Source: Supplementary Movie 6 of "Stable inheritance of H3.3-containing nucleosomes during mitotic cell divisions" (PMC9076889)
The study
The authors label existing histone H3 variants in living mouse embryonic stem (mES) cells, follow the label in individual cells over a cell cycle, and test which DNA-replication proteins affect what happens to these older ("parental") histones.

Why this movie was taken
It shows a double mutant, filmed for comparison with wild type and each single mutant. The cells carry Mcm2-2A (a histone-binding mutation in a subunit of the replicative helicase) and a knockout of Pole4 (a subunit of DNA polymerase epsilon). Histone H3.1 carries a SNAP tag at its endogenous gene. Red is TMR dye attached to H3.1-SNAP in a 30 min pulse and then washed out, so H3.1 made later is not labelled. Imaging began at least 4 h after labelling. Single panel, spinning-disk confocal; each frame is a maximum projection of a 21 µm stack with 3 µm steps. The methods give one frame every 20 min for 16 h; this file has about 40 frames and no printed clock, so its exact time span is unsure. Scale bar 10 µm.

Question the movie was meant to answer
How do the amount and distribution of labelled H3.1 in a double-mutant cell behave over time?

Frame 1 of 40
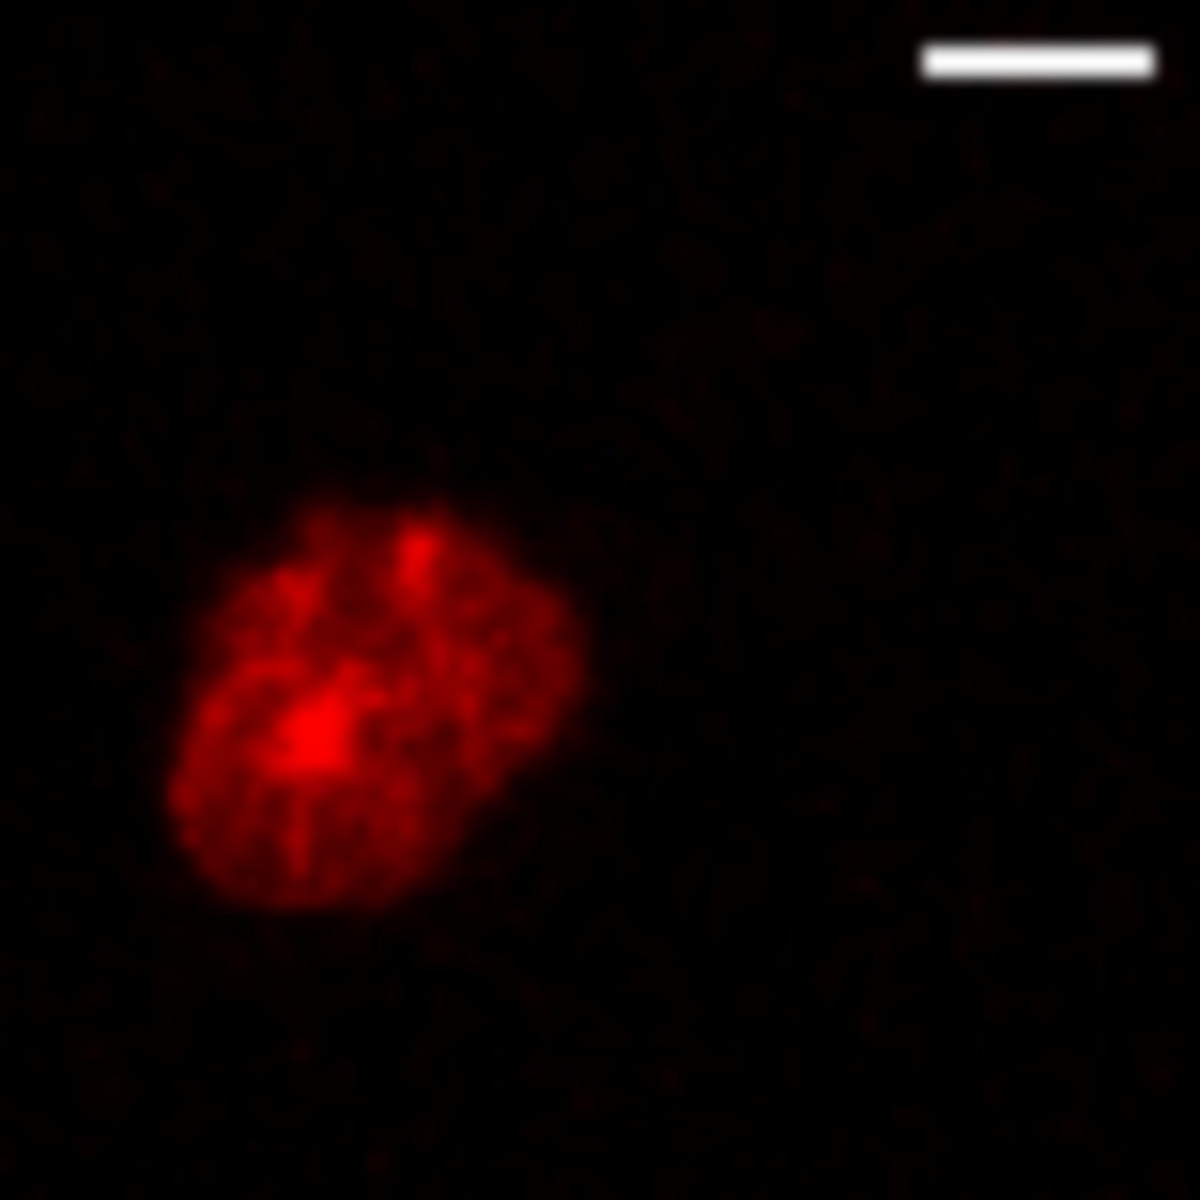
This mES cell carries a fixed cohort of old H3.1, because TMR marked only the H3.1-SNAP present during the pulse and everything made since is dark. H3.1 is normally deposited with DNA synthesis by CAF-1 and, once in nucleosomes, stays put for a long time. From other work, each replication fork displaces parental H3-H4 and hands it back to the new strands: Mcm2's histone-binding domain favours transfer to the lagging strand, and Pole3-Pole4 favours the leading strand. With both routes impaired, old histones might be lost, or might still be recycled through other chaperones. Simple sharing at division should halve the label per daughter while conserving the total, so a fall before division, beyond bleaching, would point to loss.

At the start the chromatin is in interphase: TMR-H3.1 fills a nucleus of roughly 20 by 15 µm in a fine mesh with no condensed chromosomes. The brightest patch, about twice as bright as the mesh, is probably one or more chromocentres, the compact pericentromeric heterochromatin of mouse nuclei, where H3.1 is enriched in a share of mES cells (PMC12134209). The projection also overlays chromatin from different depths. Darker pockets may be nucleoli. The slightly bilobed outline could be one indented nucleus or two overlapping ones. The label alone cannot say whether this is G1, S or G2.

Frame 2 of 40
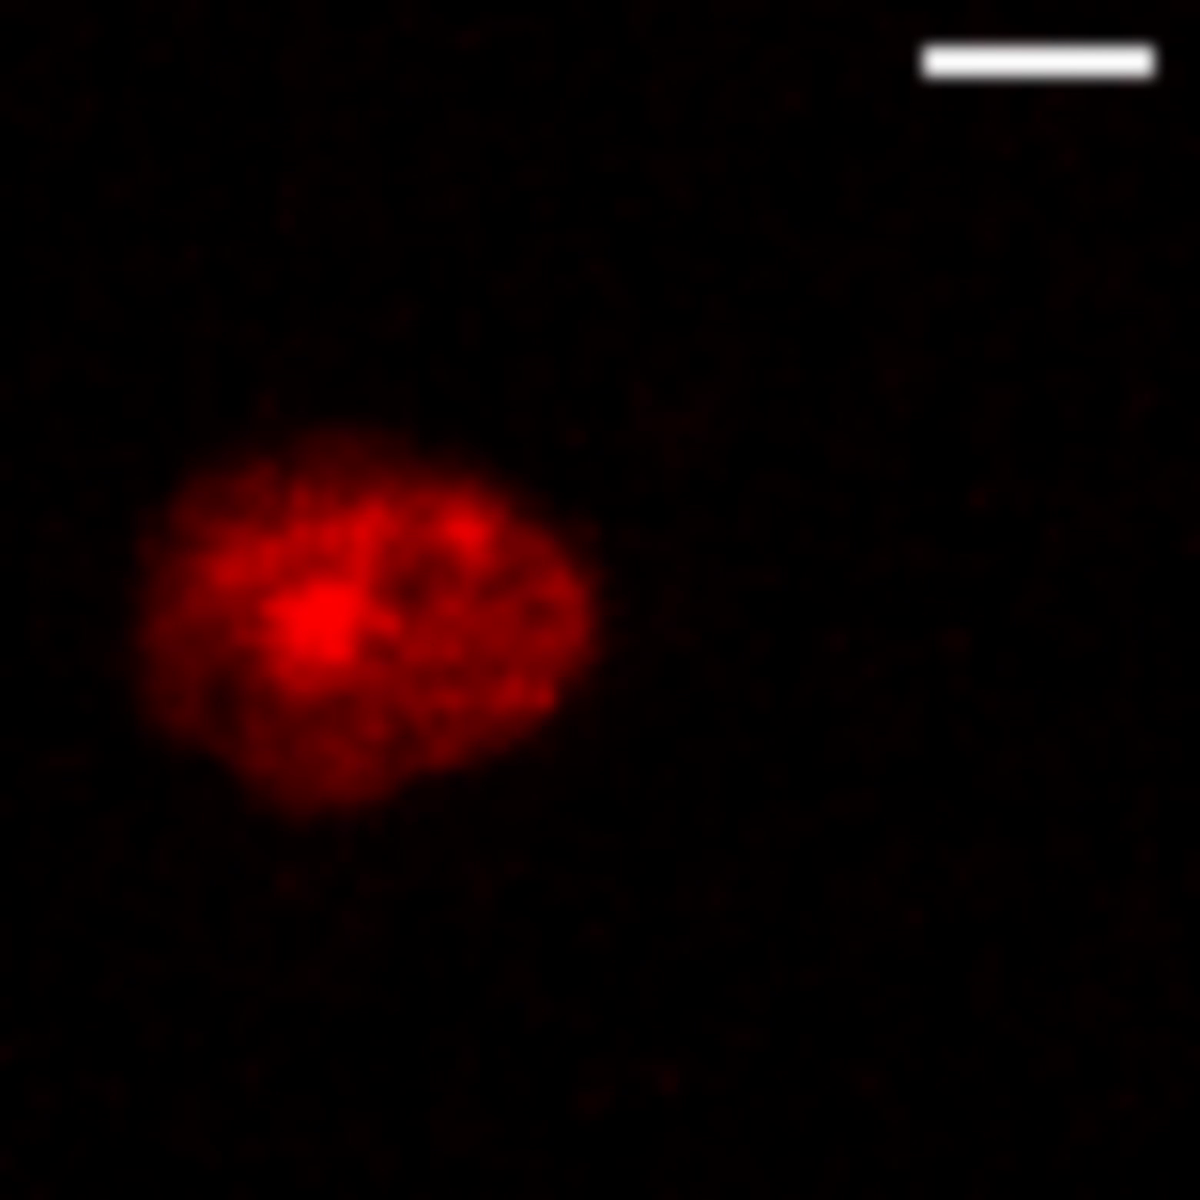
The nucleus turns and reshapes within the cell while its old H3.1 stays in place on the chromatin. The large bright domain and the smaller one near the nuclear edge both appear to persist. The line joining them swings by roughly 30 degrees, but their projected spacing changes little, from about 8 to 7.5 µm. This fits rotation of a largely intact nucleus better than histones leaving one domain and rebinding elsewhere, assuming these are the same two domains.

The two-lobed outline has become a broader oval, so one deformable nucleus now looks likelier than two overlapping ones, though the projection cannot exclude overlap. ES cell nuclei are known to be soft, and cytoskeletal forces or neighbouring unlabelled cells probably drive the movement.

The chromatin remains in interphase, with mesh and dark pockets still visible. TMR-H3.1 shows no clear drop. Small brightness changes could come from chromatin restacking in depth, so this interval gives no evidence of parental histone loss and does not reveal whether forks are active.

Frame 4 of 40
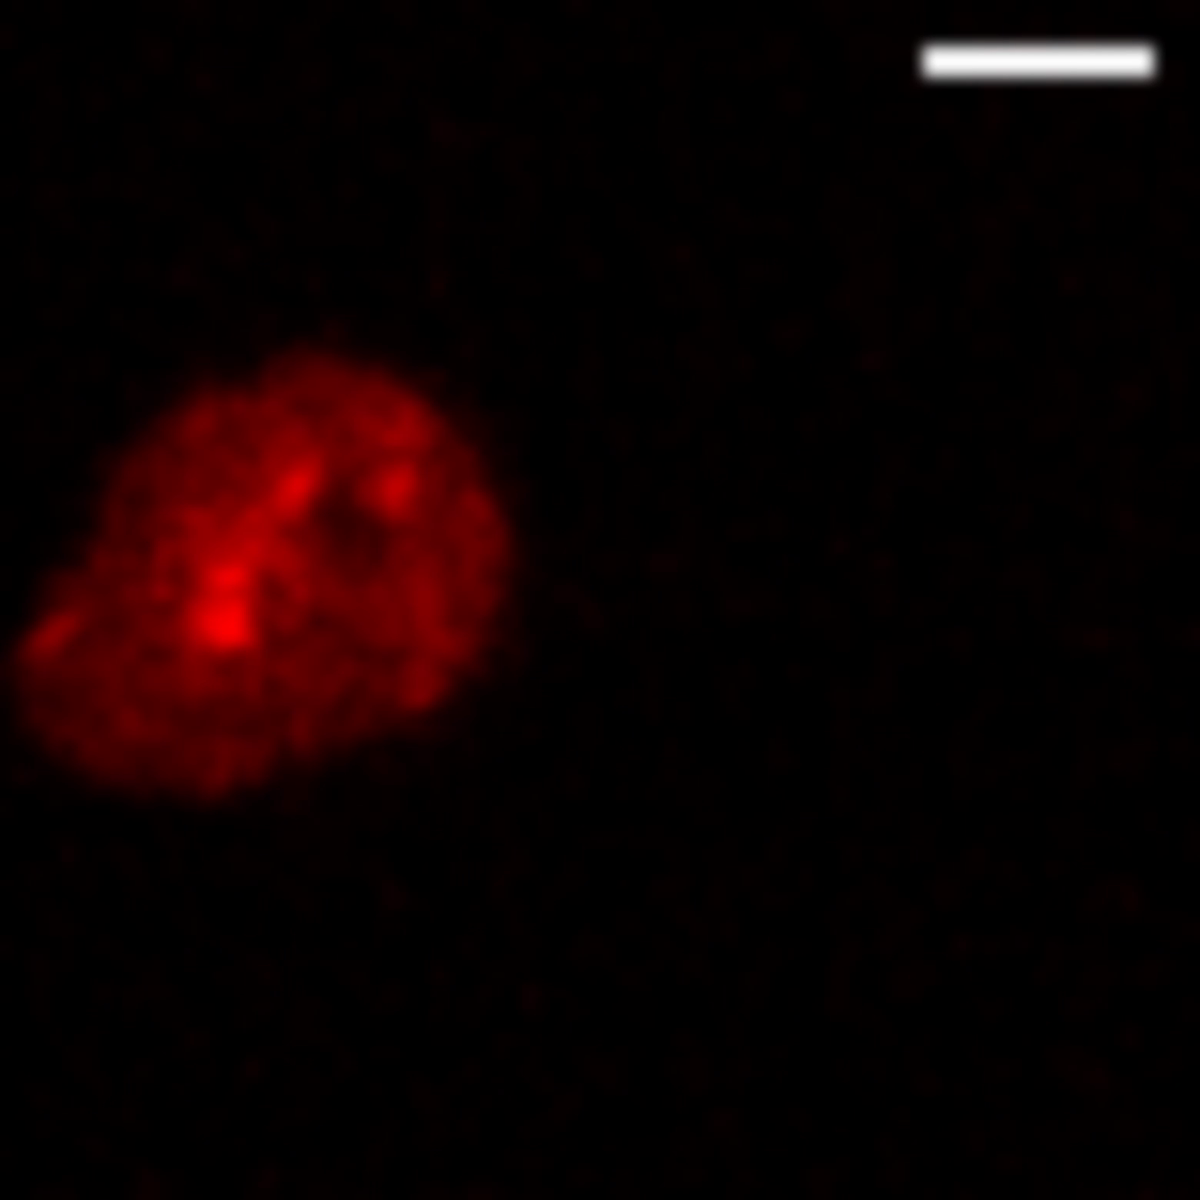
The nucleus spreads out and shifts about 4 µm within or with its cell, in two similar steps, while its old H3.1 stays on interphase chromatin. Its projected area grows by about a quarter and one end extends into a lobe that just reaches the field edge. Flattening would do this, as could real swelling as the nucleus grows through interphase; the projection cannot separate the two.

The large bright domain narrows and now looks like a main focus plus an elongated one. A third focus lies across a dark pocket, probably a nucleolus, which mouse chromocentres often border. These are probably overlapping chromocentres drawn apart, not histones moving between sites: the main focus and the one across the pocket separate from about 7.5 to 9 µm with little further rotation.

TMR-H3.1 is dimmer per unit area, most clearly in the large domain, but the label summed over the whole projected nucleus does not fall. The same old histones are spread over more area, so the dimming gives no sign of parental histone loss.

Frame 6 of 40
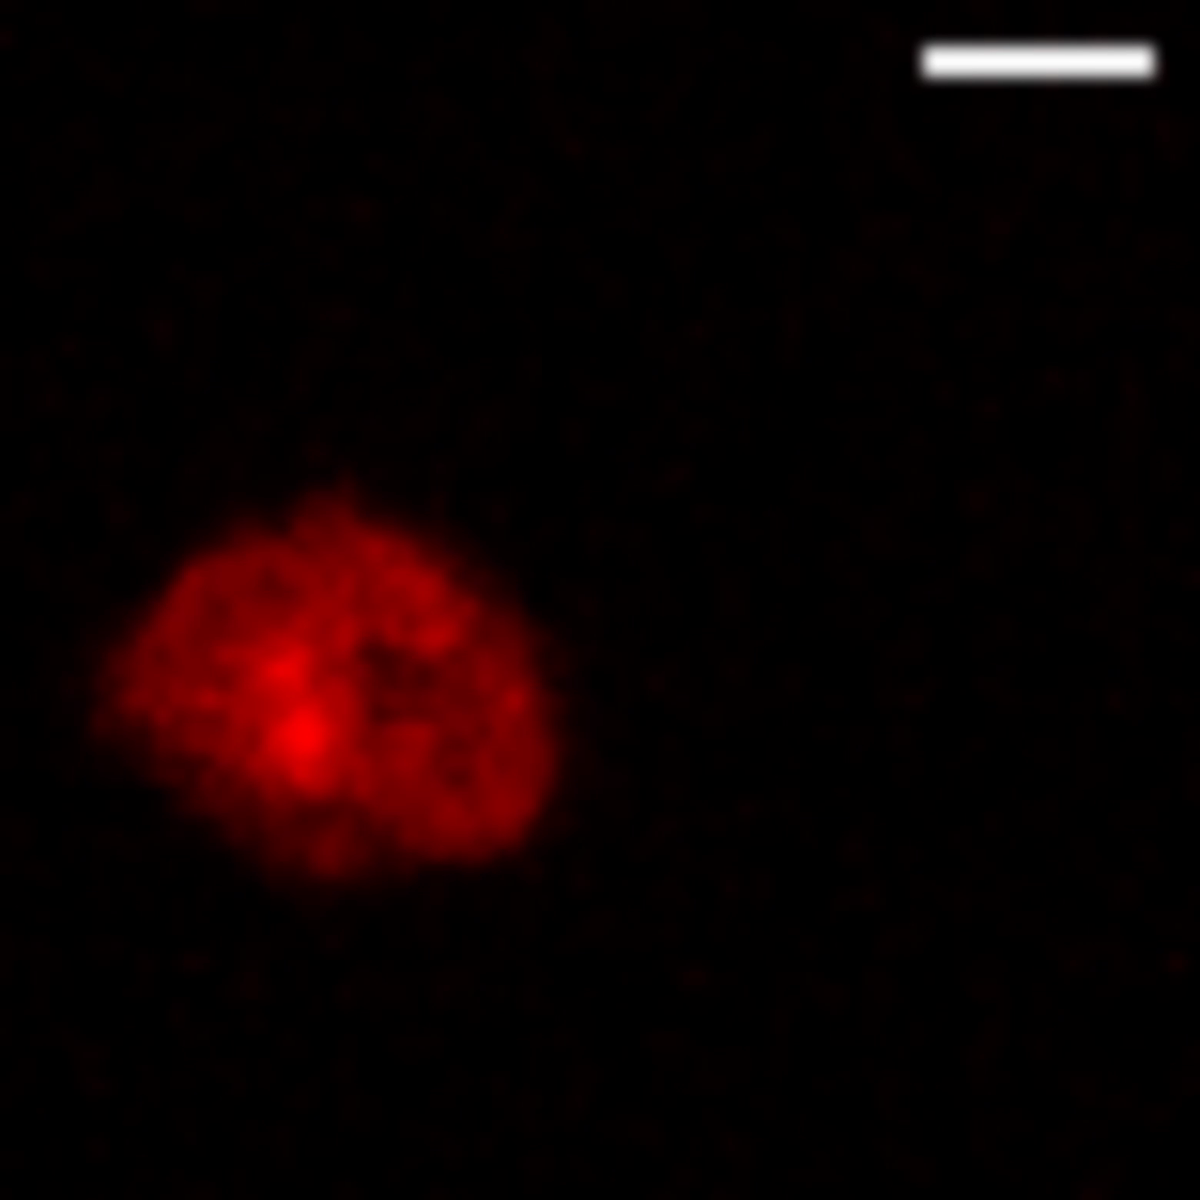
The nucleus retracts its lobe and becomes compact again while still in interphase, so the spreading in the previous note was at least partly reversible. The lobe shortens first; the projected area then falls, to roughly four fifths of its earlier value, as the nucleus shifts about 5 to 6 µm overall. Flattening or bending of a soft nucleus now explains the earlier expansion better than permanent growth.

As the nucleus compacts, TMR-H3.1 brightens by about 15% across the mesh. The pulse-labelled pool cannot be replenished, and the label summed over the nucleus stays nearly level, so the same chromatin is simply packed more densely. The earlier dimming was therefore spreading, not parental histone loss, though a loss of a few per cent or slight bleaching could be hidden.

The main bright domain and dark pocket persist, but the focus across the pocket becomes less distinct and the edge focus is no longer recognisable. These probable chromocentres may have tilted or merged in projection rather than lost H3.1. No chromosome condensation is visible.

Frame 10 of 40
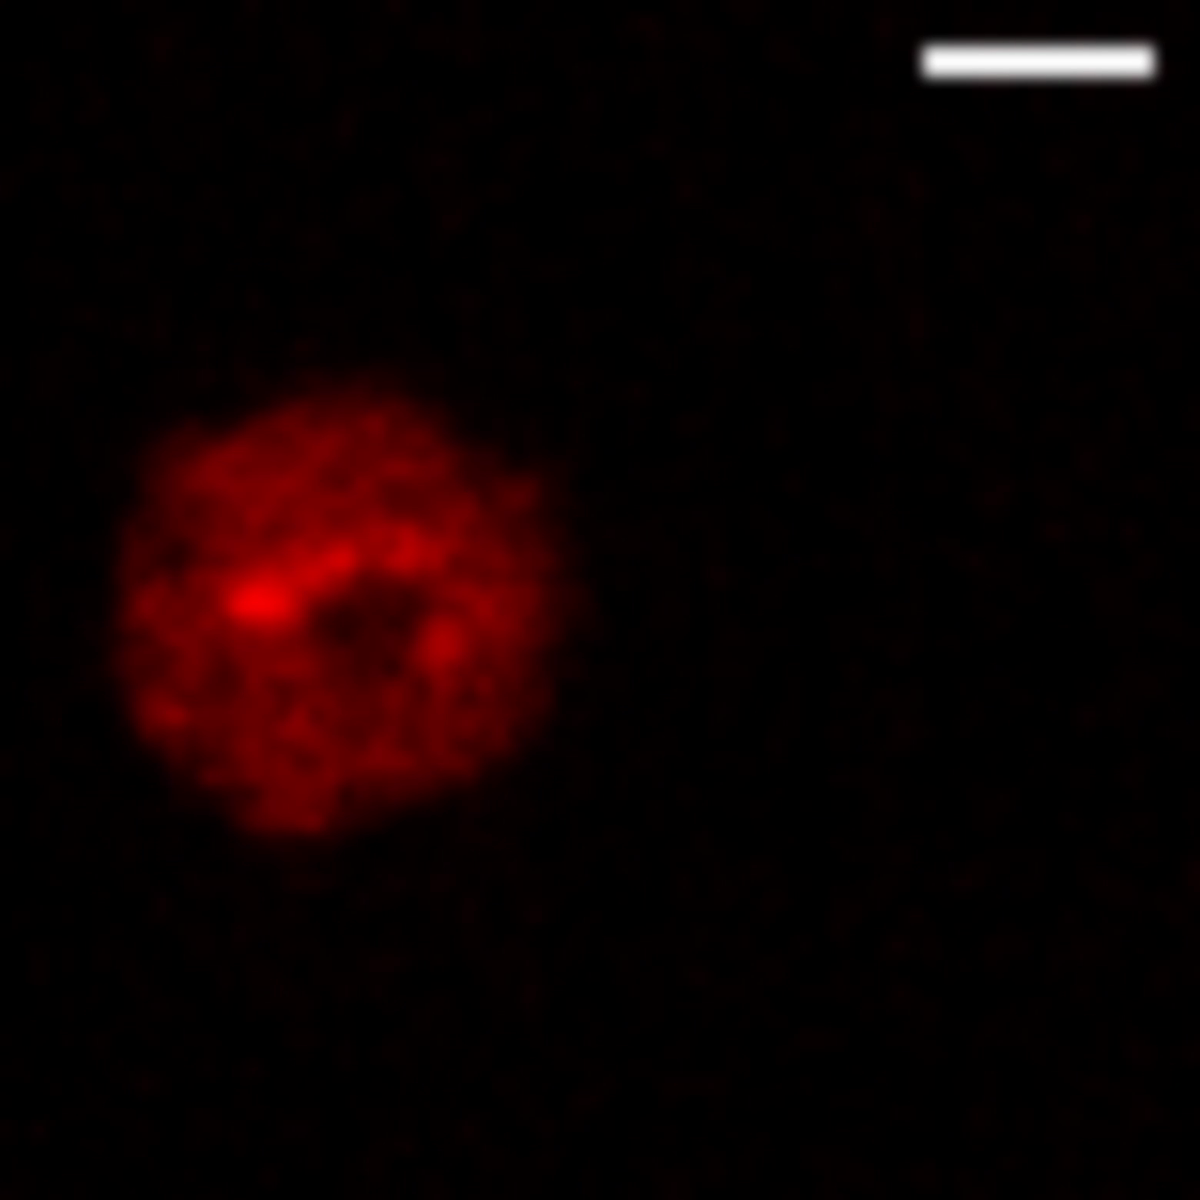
The nucleus rounds out and keeps turning, and its interphase chromatin now lies clearly around one large dark pocket about 4 µm wide, most likely a nucleolus. The main bright domain swings roughly 40 degrees around this pocket, with the largest turn early, and stretches along its border. The focus across the pocket becomes distinct again by mid-interval and stays about 8 µm from the main domain. Its return fits the earlier idea that tilt or overlap had hidden it. Chromocentres clustered on a nucleolar surface would move together like this, without H3.1 leaving one site for another.

The projected area is about a fifth larger, and TMR-H3.1 in the mesh is about 15% dimmer. The label summed over the nucleus is unchanged, and still matches the first frame to within a few per cent, so the old H3.1 is spread more thinly rather than lost. Over this first stretch, about 3 h at the stated rate, neither bleaching nor parental histone loss has removed a noticeable share.

The persistent pocket and absence of condensed chromosomes show that the cell has not entered mitosis, but G1, S and G2 remain indistinguishable.

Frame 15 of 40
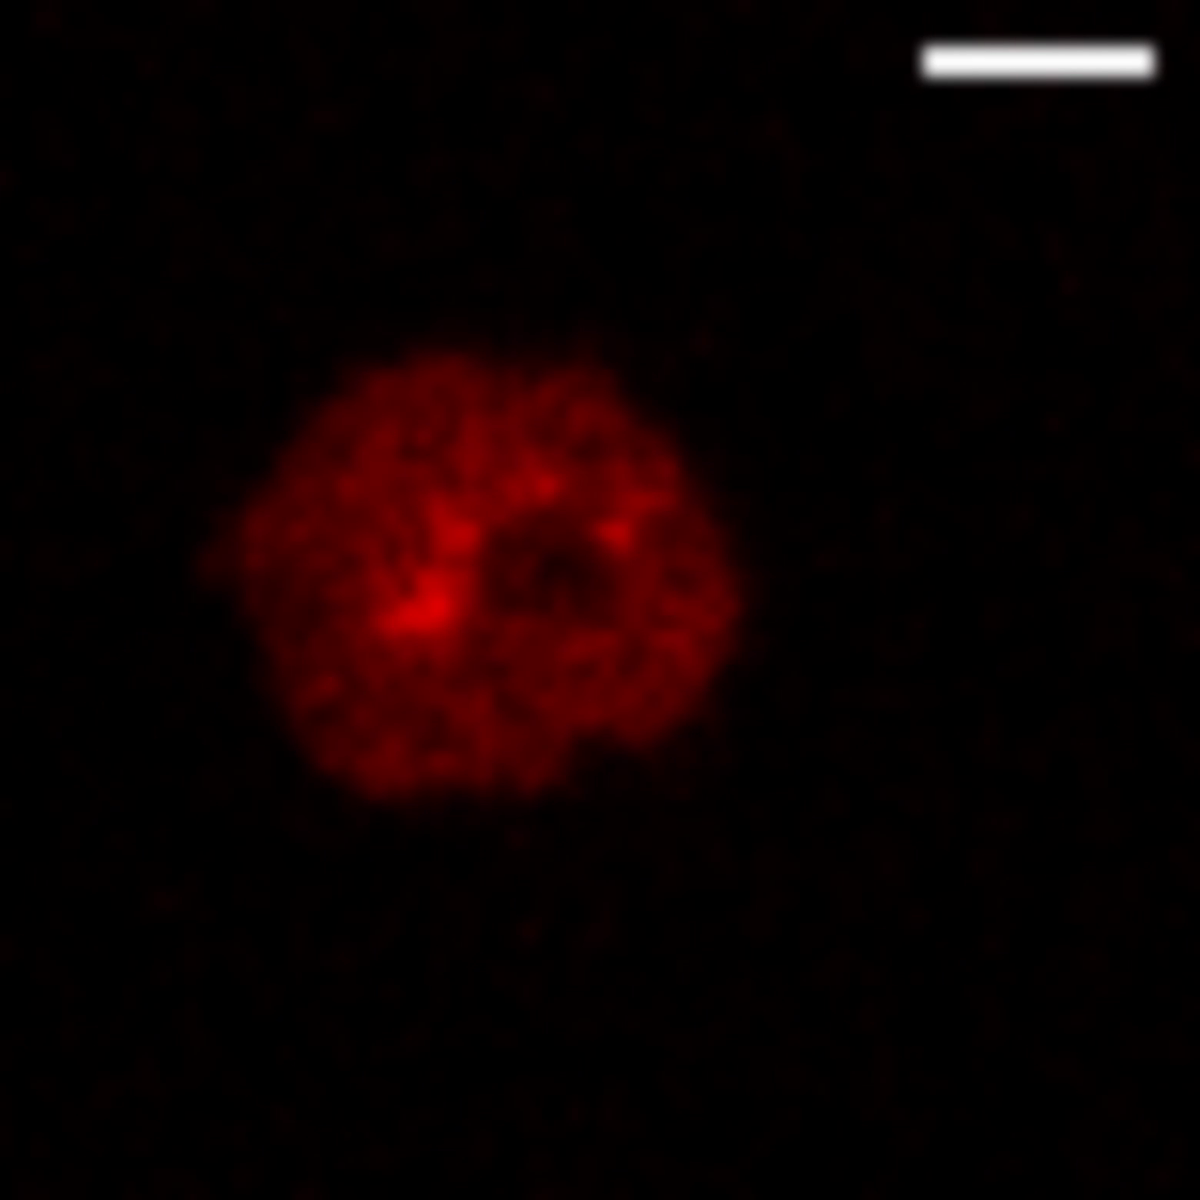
The nucleus folds inward and partly smooths out again, showing how readily its lamina and chromatin yield. A cleft opens on the side away from the H3.1-rich nucleolar border, deepens toward the probable nucleolus by mid-interval, then shrinks to a shallow notch. Its reversibility argues against division; microtubules around the centrosome or an unlabelled neighbour might press there.

The two main H3.1-rich foci turn about 35 to 40 degrees around the dark pocket, nearly all early, while their spacing stays near 8 to 9 µm. Old H3.1 therefore still travels with perinucleolar heterochromatin, and a third small focus becomes distinct on that border.

TMR-H3.1 dims by about an eighth across the mesh while projected area grows by roughly a tenth. The label summed over the nucleus falls only about 3%, so spreading explains most of the dimming. The small remainder could be slight bleaching, growth in depth that the projection hides, or the first modest loss at forks; no abrupt loss is visible.

